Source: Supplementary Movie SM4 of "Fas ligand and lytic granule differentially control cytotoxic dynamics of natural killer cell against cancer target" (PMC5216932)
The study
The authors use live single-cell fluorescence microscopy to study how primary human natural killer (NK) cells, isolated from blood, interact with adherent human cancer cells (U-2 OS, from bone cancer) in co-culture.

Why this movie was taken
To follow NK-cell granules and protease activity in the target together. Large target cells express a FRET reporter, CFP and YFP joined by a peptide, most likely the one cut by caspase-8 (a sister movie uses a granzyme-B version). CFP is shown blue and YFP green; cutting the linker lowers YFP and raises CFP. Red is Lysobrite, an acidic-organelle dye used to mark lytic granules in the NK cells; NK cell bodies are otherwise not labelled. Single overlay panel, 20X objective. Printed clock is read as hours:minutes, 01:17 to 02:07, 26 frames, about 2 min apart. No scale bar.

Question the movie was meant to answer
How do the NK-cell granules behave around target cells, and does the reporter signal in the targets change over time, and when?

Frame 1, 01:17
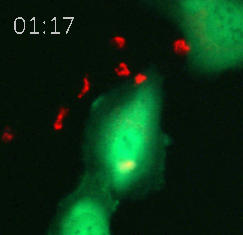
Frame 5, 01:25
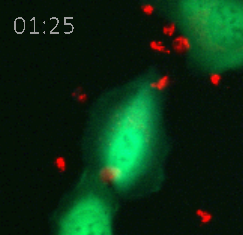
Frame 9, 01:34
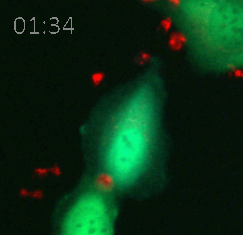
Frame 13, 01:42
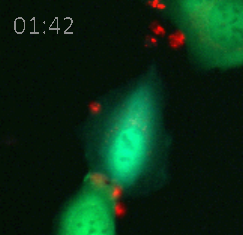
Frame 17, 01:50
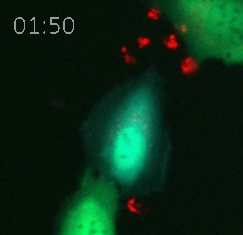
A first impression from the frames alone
Reporter cleavage begins before the only clear granule clustering at the junction. Seen: the central target's CFP share is already about 15% above the other targets at 01:17 and rises 7-11% by 01:25. The junction NK cell's granules cluster at 01:27-01:31 and again at 01:36-01:42, with no step in the climb. Known: a lytic hit usually needs granules brought to the synapse first, while death ligands can start caspase-8 without it. Inference: the visible clustering did not start this death. An earlier hit or death-receptor signalling is more likely. Cell-to-cell variation in reporter level could explain the offset at 01:17, but not the later climb.

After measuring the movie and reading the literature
Target's death signal rises before granules gather
In one filmed cancer cell a death-enzyme sensor was already climbing before a killer cell visibly bunched its granules beside it, as the authors report for this movie: a slow death signal first, then a granule attack.

What is untested comes first. The cause of this cell's signal cannot be tested in the movie: nothing before 01:17 is shown, no pathway is blocked, and only one dying cell carries this reporter (n = 1).

A killer cell can destroy a cancer cell by emptying toxic granules into it, or by touching its death receptors, which switch on caspase-8. The first reader saw the target's protease sensor change before the killer cell at its lower junction gathered its granules.

The pixels agree. At the first frame the central target's CFP share is 0.31-0.32, against 0.276 and 0.286 in the two other targets, and it rises 5-9% by 01:25 while theirs do not move. Four of four regions agree and nothing is saturated. Granules become compact at 01:27-01:31 and 01:36-01:40, partly perhaps through focus.

The climb has no jump at those times, but it does steepen. A single bend fits best at 01:34-01:40; whether it beats a smooth curve depends on the scale used. So the clustering did not begin the rise, but it may have added to it. The same killer cell was also already on the target at 01:17, so an earlier effect of its own is possible. The upper-right target drifts up slightly after 01:54.

The measurement does detect a granule hit: in the granzyme-B movie the sensor is flat until granules spread at 00:13, then climbs steeply. With EGTA there is no change. Different reporters make this a contrast, not a repeat.

From 01:56 another killer cell reaches the upper tip and the target rounds up at 02:02-02:03. Its granules look scattered by eye and its red signal halves, but spot counts do not confirm lasting scatter.

The paper reports this. Citing this movie, it describes gradual caspase-8 induction before a lytic contact, granule transfer and rapid death, in an unstated number of cells. Fig. 3D shows this very cell, green at 0:00, with the upper-tip killer cell arrowed. Knockdown of caspase-8 and Fas blockade support FasL across the population, not in this cell. A later study with other reporters likewise found caspase-8 activity to depend on CD95.

One loose end: a killer cell stays about 25 minutes without obvious release, while the paper calls contacts preceding the rise short. Its own Fig. 4D includes contacts of 20-60 minutes, and this rise began earlier, so there is no clear conflict. The finding is real, sensibly interpreted and already published.

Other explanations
1) Earlier unseen partial granule hit, with granzyme B cutting the linker or acting upstream. For: clip starts at 01:17. Granzyme B and caspases share cleavage after aspartate, and cleavage of procaspase-8 by granzyme B has been reported. Against: gradual rise, unlike SM2 (n = 1); PMC6092488 found no efficient caspase-8 activation by granzyme B. About 15%.
2) TRAIL or cytokines. For: same caspase route; the authors leave about 23% of death unexplained. Against: TRAIL block had no effect; 2 neighbours do not respond early. About 6%.
3) Spontaneous death or phototoxicity. Against: neighbours under the same light; no death without NK cells in Fig. 1B. About 3%.
4) Display, bleaching or red bleed. Against: internal controls, masking, no saturation, 4 of 4 regions agree. About 1%.
Separate from the start: clustering at the junction boosted an ongoing rise. Compatible with the bend at 01:34-01:40; cannot be excluded.

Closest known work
PMC5216932 (source, opened): same finding and same cell; nothing left as new in the main claim. PMC6092488 (opened at matching passages): CD95-dependent caspase-8 reporter cleavage alongside granzyme-B activity in HeLa with NK92-C1; same two-pathway logic, different cells and reporters, no granule imaging in the passages read. PMC5946154 (opened at matching passages): FasL lies in vesicles of NK granule compartments and part of it moves to the synapse; no target caspase signal in those passages. PMC8410835 (abstract only): additive sublethal T-cell hits; perforin-based.

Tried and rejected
Step at clustering: none consistent. Smooth curve v bend: my first reading, that a smooth curve is clearly better, holds on B/G but not on share or log scale in 2 of 4 regions, so it was withdrawn as a decisive test. Bleaching, drift, scale: rejected by the two other targets before 01:54. Saturation: none in G or B. Automatic listing of NK objects near the target missed the upper-tip NK cell in most late frames; spot counting there did not confirm lasting scatter. Dark gaps in green at the junction are small. SM3 frames 23 and 27 gave false low ratios because NK cells lay in the background patch. A check returned no output and was rerun as checks. Four literature searches found nothing closer than the source.

